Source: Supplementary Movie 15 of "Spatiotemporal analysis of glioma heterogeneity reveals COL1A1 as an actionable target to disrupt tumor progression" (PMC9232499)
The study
The authors examine how glioma cells are arranged and how they move within tumours and at the edge with normal brain, using mouse models, human tissue, brain-slice cultures and imaging in living mice, and test the role of the collagen gene Col1a1.

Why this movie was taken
It is one of three in vivo films (14-16) made to complement films of cultured slices. GFP-positive NPA mouse glioma cells (activated NRAS, p53 and Atrx knocked down; Col1a1 not knocked down) were implanted in the cortex of a tdTomato mouse and filmed through a cranial window by two-photon microscopy, 7-15 days later, more than 100 µm below the brain surface. Green: glioma cells. Red: membrane tdTomato, marking normal brain tissue. Single panel, one image every 5 min; 101 frames, so about 8 h if no time points were dropped. Scale bar 100 µm. Whether this field is the tumour core or its border is not certain from the files.

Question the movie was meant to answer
How do glioma cells move inside a living brain, and does their movement differ between parts of the field?

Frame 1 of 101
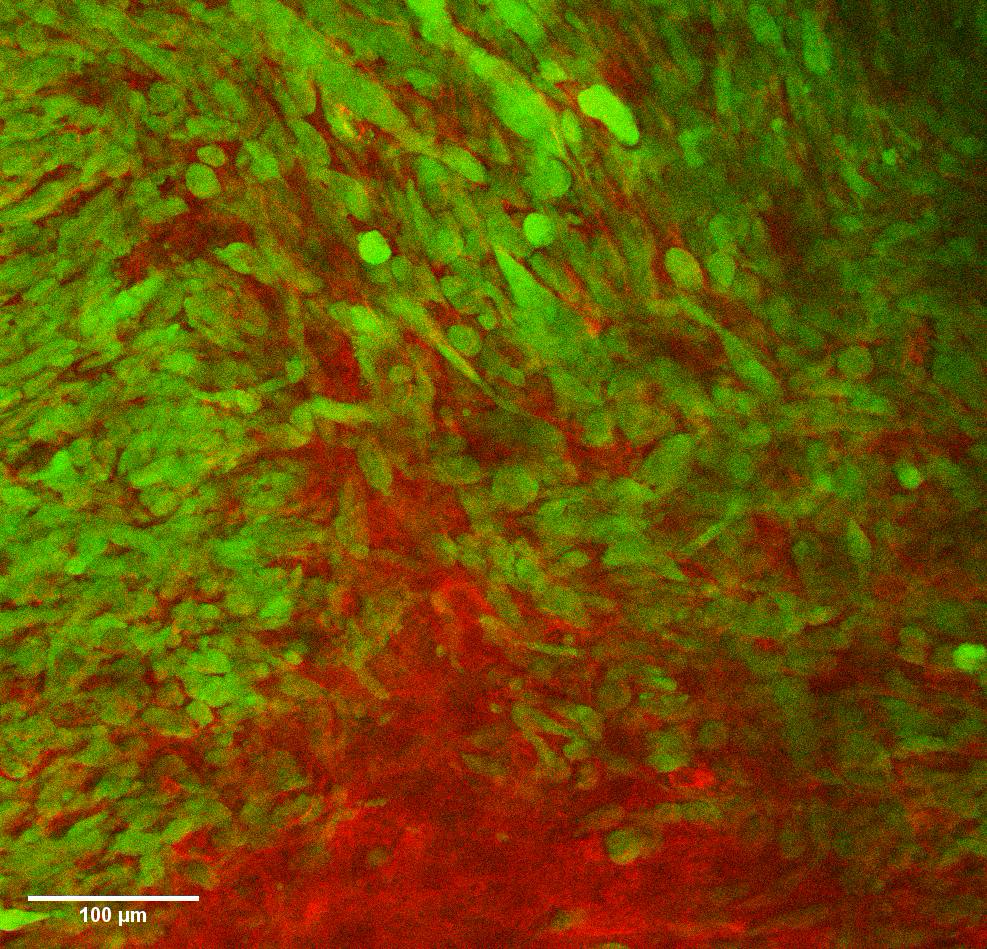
The system is a high-grade glioma growing inside living mouse cortex. Activated NRAS keeps growth signalling on in these GFP-positive cells, while loss of p53 and Atrx weakens checkpoint and genome control. The host tissue around them carries membrane tdTomato, which labels not only neurons but also glia, vessel walls and immune cells. In other work, glioma cells invade by extending a leading process and pulling the nucleus after it, often along vessels or fibre tracts; densely packed, elongated cells can also align and move as streams. The film asks which of these behaviours occurs here, and where.

The tumour has already replaced much of the host tissue. On one flank glioma cells are tightly packed, with host membrane reduced to thin seams between them, many running parallel to the cells. Next to this, larger spindle-shaped cells share a different, oblique axis, so the tumour holds at least two differently oriented domains. A tdTomato-rich wedge reaches between tumour regions, with sparser, less uniformly oriented glioma cells along its edges, so this may be an invasion front or surviving host tissue. A few bright, rounded cells could be dividing, dying or seen end-on. Alignment hints at collective movement, but a single frame cannot show direction or speed.

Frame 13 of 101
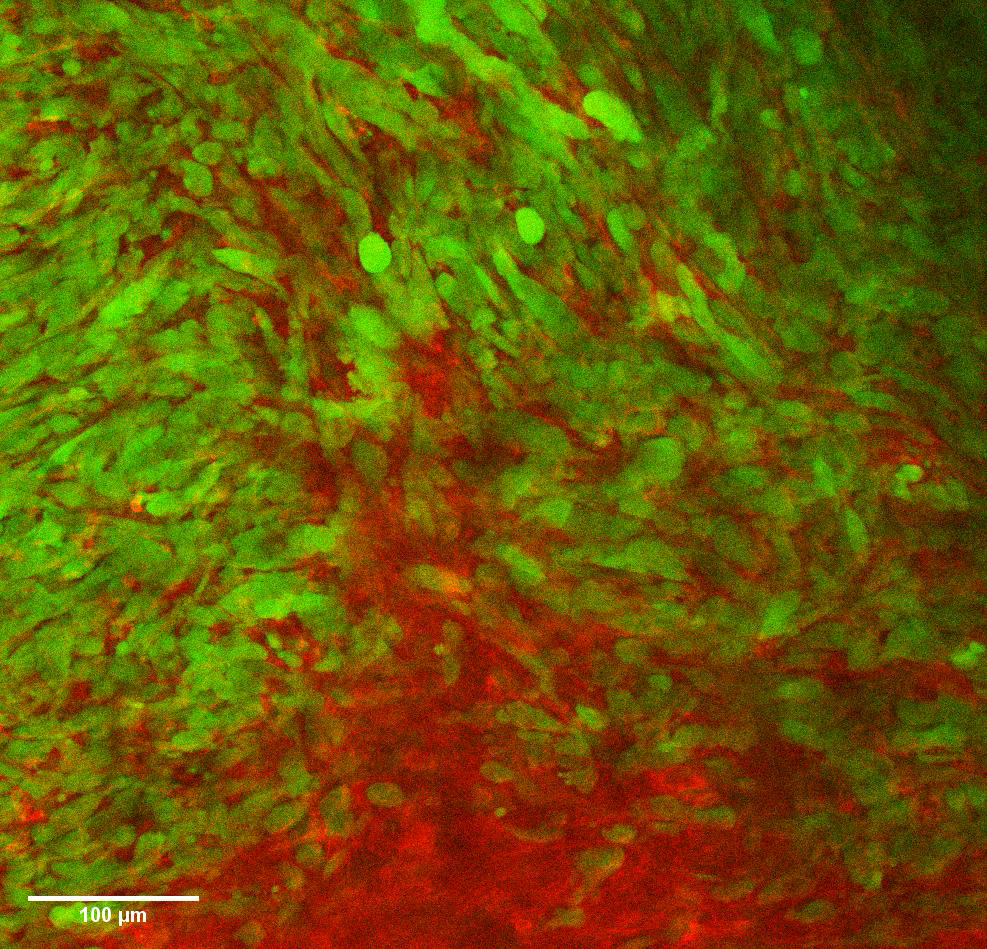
The glioma tissue is rearranging locally while keeping its overall architecture. Over about an hour, several bright rounded or plump cells in the oblique domain barely change position, while the spindle cells around them shift, narrow or leave the imaged plane. Because those stationary cells act as landmarks, sideways drift of the whole brain cannot explain the changes among their neighbours. The packed flank and the oblique domain both keep their axes, so cells are probably sliding along neighbours without losing shared alignment; net direction is still unclear.

At the tip of the host wedge, a thin spindle cell fades from view as a tdTomato-rich patch expands beside a ragged-edged glioma cell. Tumour cells may have moved aside or host cells moved in, but a small focus shift could look similar, as it could for glioma cells newly visible deeper in the wedge.

The bright rounded cells become more oval without dividing, which makes ordinary mitosis less likely; they may be poorly motile or stressed.

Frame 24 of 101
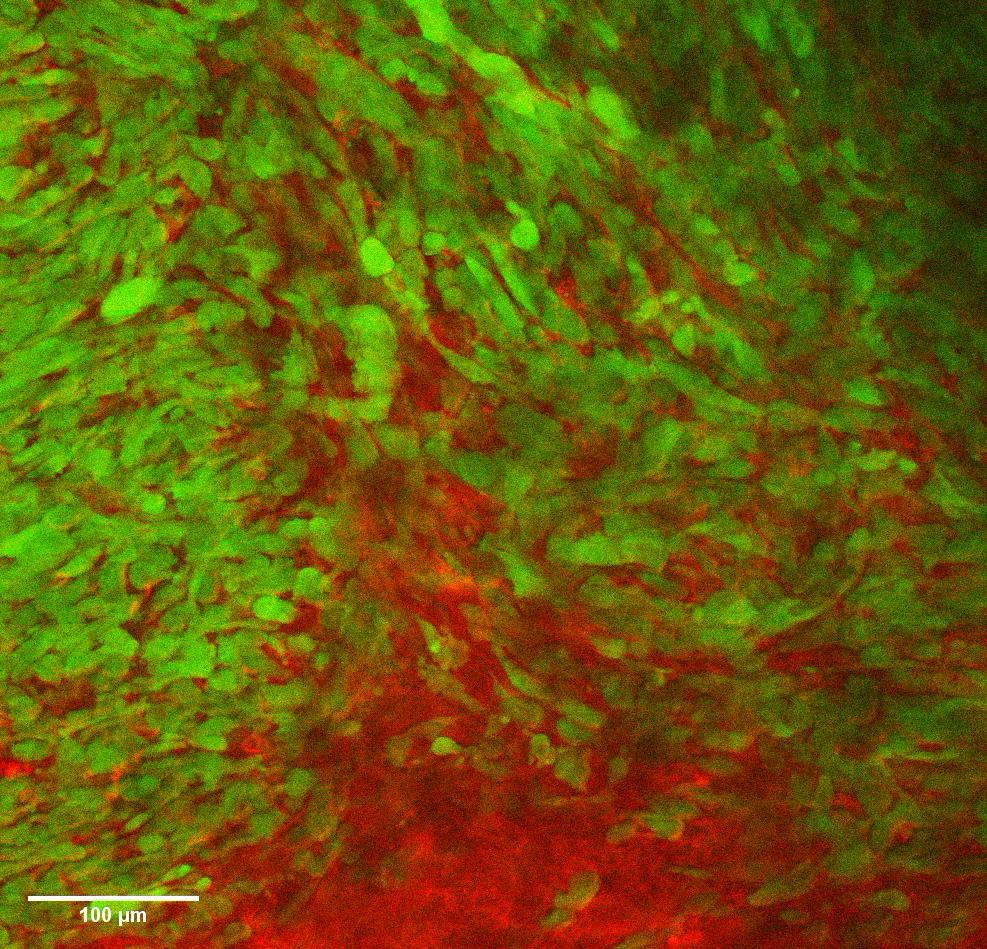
The packed flank is exchanging visible neighbours faster than the oblique domain, but its cells are not clearly faster movers. Over this hour most flank cells cannot be followed, least of all beside the broad base of the wedge, yet their replacements keep much the same axis, so cells are probably sliding past one another within a shared alignment. Cells that can be followed for half an hour have so far moved at a similar median net speed in both domains, about 7 µm/h, so small, crowded flank cells slipping out of the plane could explain the faster exchange. One bright flank cell stays put as its neighbours change, shortening from a blurred spindle into a plump oval; it may be retracting before division, though a small focus change could contribute.

In the oblique domain, the two brightest rounded cells remain almost stationary and undivided, further weakening mitosis. Nearby, a bright patch resolves into several small round bodies, suggesting blebbing or death, though small cells entering focus could look similar.

At the wedge tip, the tdTomato-rich patch narrows and a glioma spindle now lies across it, weakening my earlier suggestion of host cells moving in. The larger wedge persists, so there is no clear overall tumour advance.

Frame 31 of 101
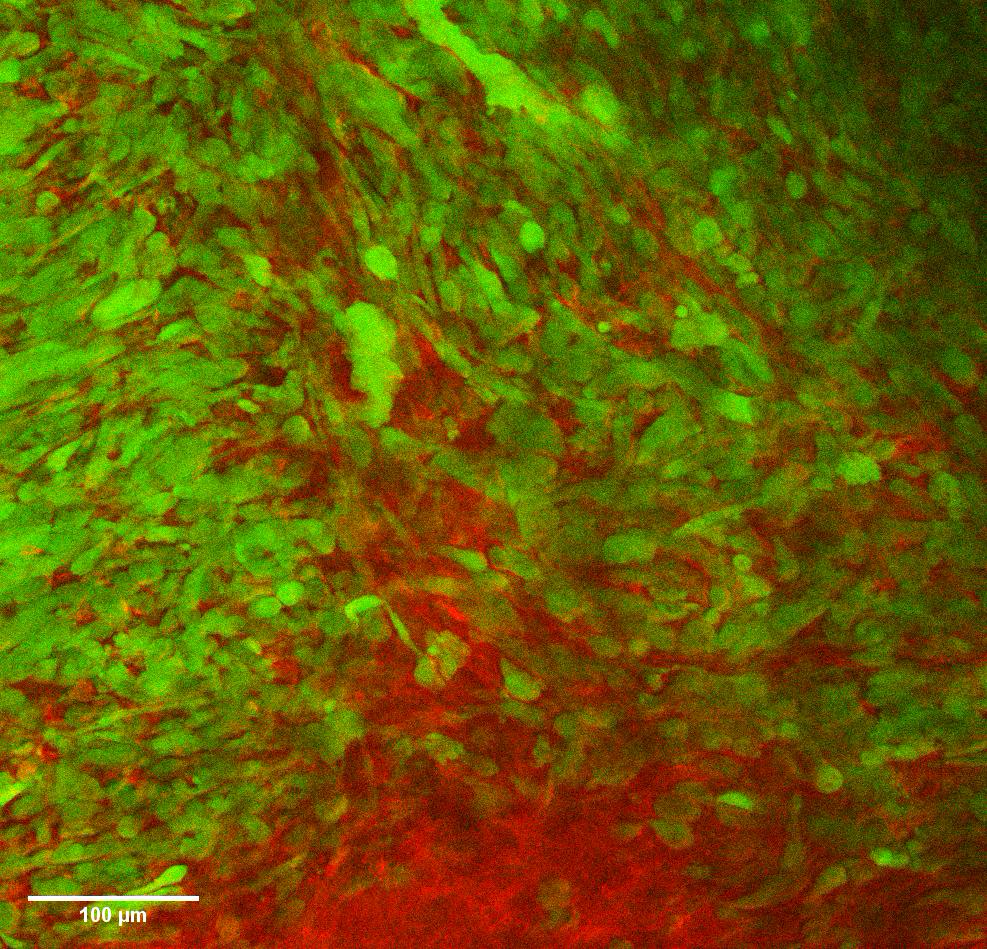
Individual glioma cells are now remodelling their shape at the border between the packed flank and the host wedge. A bright tip emerges from the flank side and within about 15 minutes becomes a thin, hooked cell or process, with a strand leading to a lobed glioma cell in the wedge. This probably reflects protrusion into host tissue, as in leading-process invasion, but a cell rising into focus could look similar, particularly as other glioma cells appear along the wedge at nearly the same time. The wedge itself does not visibly shrink.

The large ragged-edged cell loses its side extension over the first 15-20 minutes while its body stays anchored: retraction without net movement. The bright flank cell lengthens along the shared axis and dims without dividing, which argues against my suggestion of pre-division rounding.

In the oblique domain, the clustered round bodies rearrange beside a broad cell and a few small ones remain, still consistent with blebbing or death. The rounded landmark cells stay put.

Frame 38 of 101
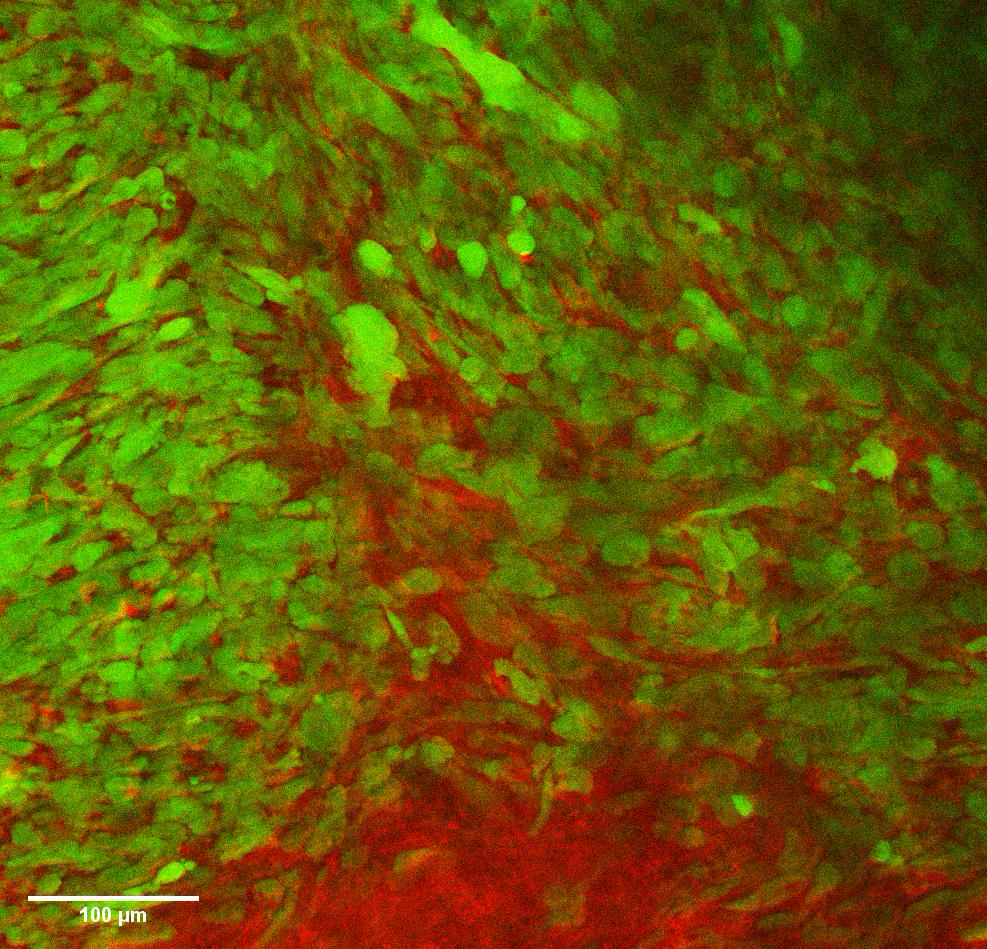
Individual glioma cells are changing state in the oblique domain while the tissue keeps its architecture. Over about 35 minutes, a small glioma body lying next to one of the rounded landmark cells contracts from a cap into a sphere. Midway, the landmark cell points a short blunt tip toward it, then rounds again. The two are separate in the plane from the start, so budding or division is not shown; they could be neighbours, or parts of one cell joined at another depth. In the last 5-10 minutes a tdTomato-bright cap touches the landmark cell, perhaps a microglial cell or macrophage, though membrane tdTomato cannot identify it and engulfment is not shown. Between this cell and the other landmark, a bright spindle shortens into a smooth oval within about 15-20 minutes, making it a new candidate for mitotic rounding; retraction or tilting out of the plane could look similar.

At the flank-wedge border, the hooked part shrinks and disappears while its strand stays put as a short spindle, so the suspected protrusion did not become sustained invasion here. The lobed cell beside it breaks into smaller bodies, possibly dying. More glioma spindles appear deeper in the wedge, but a focus change could reveal them. Flank cells continue exchanging neighbours along their shared axis.

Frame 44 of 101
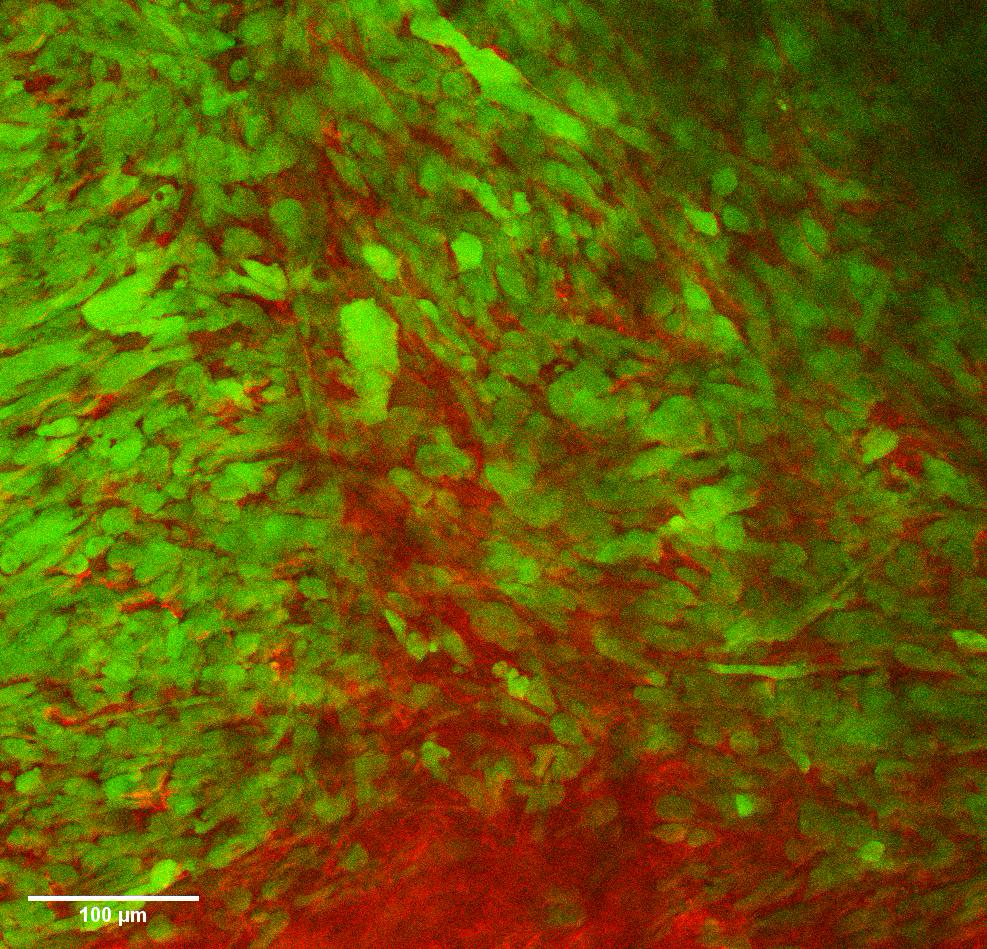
The glioma tissue is losing cells in both the oblique domain and the wedge while neighbours hold their places. In the oblique domain, the landmark cell with the tdTomato-bright cap shrinks to an irregular remnant within about 15 minutes. The cap weakens and is lost over the same 15 minutes, so engulfment remains unsupported. Two bright neighbours stay in focus, making a whole-field focus shift unlikely; fragmentation fits, but this cell could have left the plane. The candidate mitotic cell becomes slightly angular without dividing, which weakens but does not exclude mitosis after 30 minutes.

Within the wedge, a smooth spindle becomes notched, then ragged, then a cluster of rounded lobes over about 30 minutes, the clearest sign of apoptotic blebbing so far. The earlier lobed cell's fragments persist beside it as small round bodies, consistent with death.

The large ragged cell smooths its lobed side while its body stays anchored, again remodelling without travelling. On the side of the wedge away from the packed flank, a slender glioma cell or process becomes visible along a tdTomato-positive strand. Host fibres or a vessel may guide it, but directed migration is not established, as it could have risen into focus. The wedge persists.

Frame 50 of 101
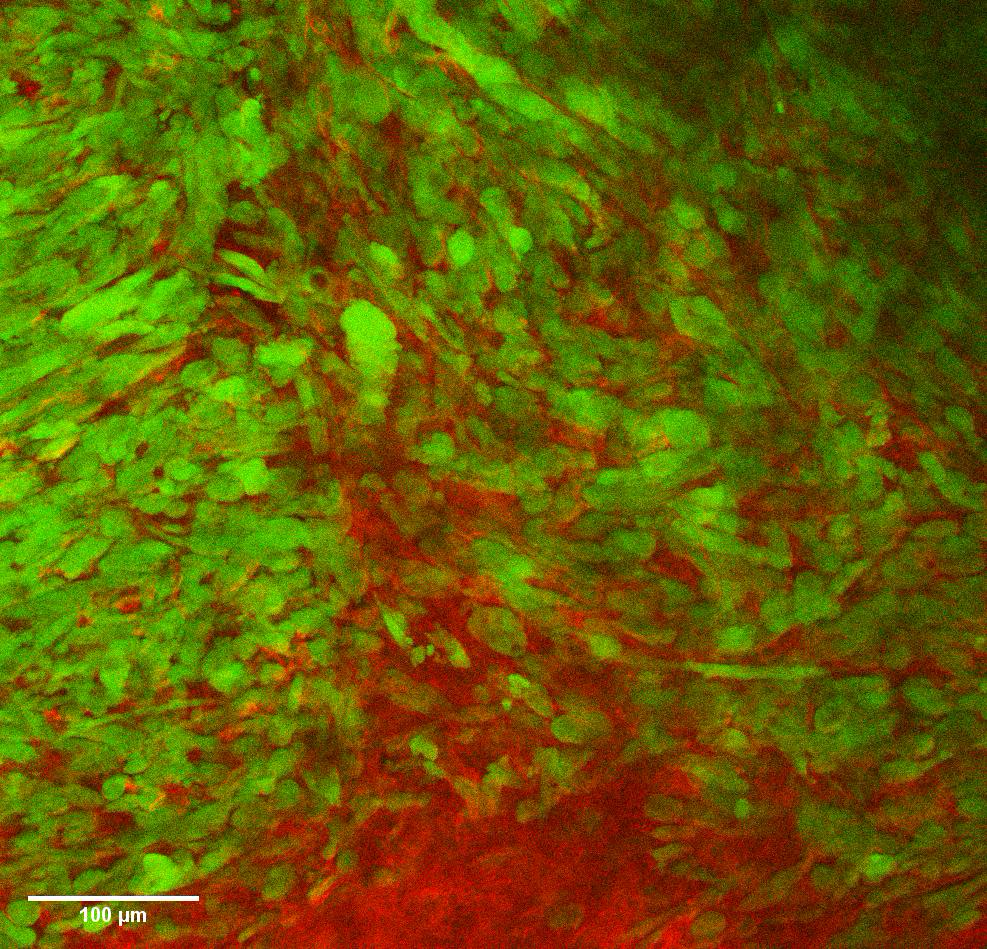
The packed flank now gives the clearest sign of movement along its own axis. A large bright flank cell, level with the anchored, formerly ragged cell, slims, and its blunt tip shifts roughly 10 µm away from the wedge, mainly in the middle 10-15 minutes, before pausing. Because the anchored cell holds position, tissue drift is unlikely; the shift could be extension rather than whole-body migration.

At the border between them, a few slender, parallel glioma cells become separated by tdTomato-rich gaps, while a broad strand of glioma cells appears alongside, running across the flank axis. Cells of two orientations may be meeting and sorting here, though tissue rising into focus could contribute.

Within the wedge, the blebbing cell's cluster of lobes sheds small separate bodies toward the end, as expected of apoptosis, while a large glioma cell beside it stays intact.

The anchored cell's tail thins and dims while its rounded end stays put, probably partial retraction. The mitotic candidate rounds and shrinks without dividing over about an hour, further weakening mitosis. The slender process remains on its host strand without clear travel, and the wedge persists.

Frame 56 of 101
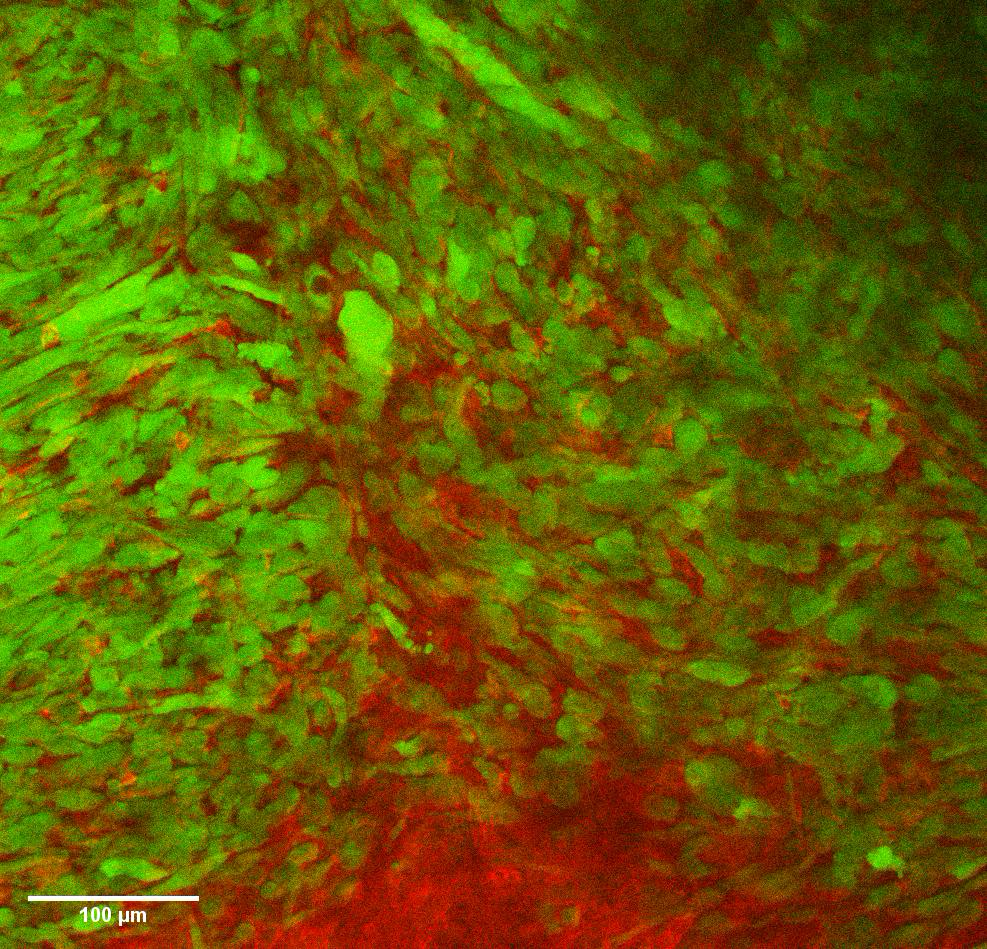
The packed flank keeps shifting along its axis away from the wedge, and a second cell now shares this direction. A bright cell between the flank and the anchored cell moves roughly 10 µm this way, mostly in the first 10-15 minutes, and its edge turns ragged. The larger flank cell becomes slimmer and straighter. Its blunt tip stalls for about 25 minutes, then reaches roughly 10 µm further within the last 5, where it meets a small tdTomato-rich body. Extension still explains this cell best, although so abrupt a step could include a change of depth, and two cells do not establish a stream.

At the border, the cross-running strand fades, exposing a thin host seam. It may have withdrawn, but its short stay makes my suggestion of sorting cells weaker and a depth change more likely.

The slender cell on the host strand shortens by about half in the last 10 minutes and thickens while one end stays put, as if retracting a process; tilting could contribute. In the wedge, the apoptotic cell's fragments dwindle. The mitotic candidate lengthens again without visible division, making mitosis unlikely. The wedge persists.

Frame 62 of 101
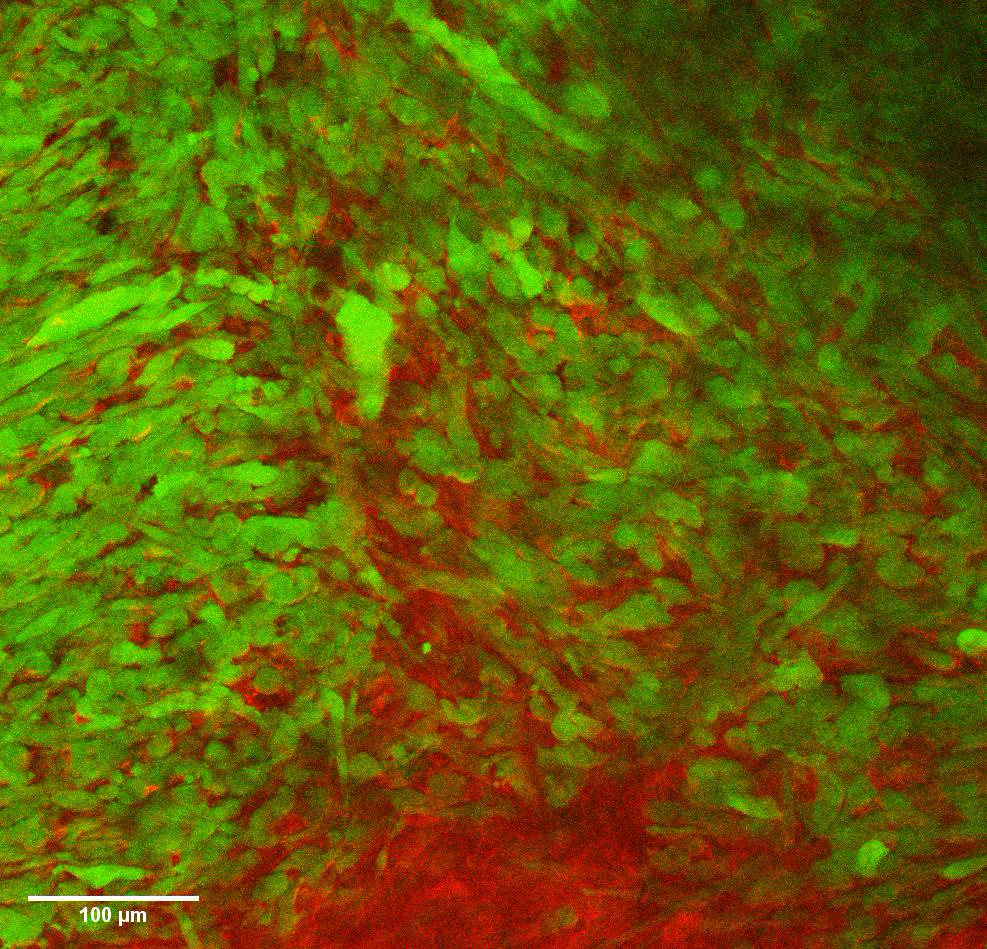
The packed flank now has one cell that clearly migrates with its whole body. The ragged cell next to the anchored cell travels roughly 30 µm away from the wedge along the flank axis, while its edge smooths and it turns from ragged to compact to elongated. It moves in every 5-minute step, slowest at the start, and the anchored cell stays put, so extension alone or tissue drift cannot explain it. About 1 µm/min is brisk: in another mouse glioma model, motile cells averaged about 8-12 µm/h (PMC6375955). Actomyosin contraction probably pulls the body into an alignment its neighbours share. The larger flank cell meanwhile tapers, and its tip creeps about 10 µm further the same way, passing the small tdTomato-rich body.

The anchored cell's tail brightens again, so my retraction reading was probably wrong; it had more likely tilted out of the plane.

At the border, a thin spindle becomes a row of beads, which suggests blebbing or fragmentation. Deeper in the flank, tdTomato-rich membrane comes to surround a round glioma cell, perhaps a macrophage, though a vessel in cross-section is possible. The wedge persists.

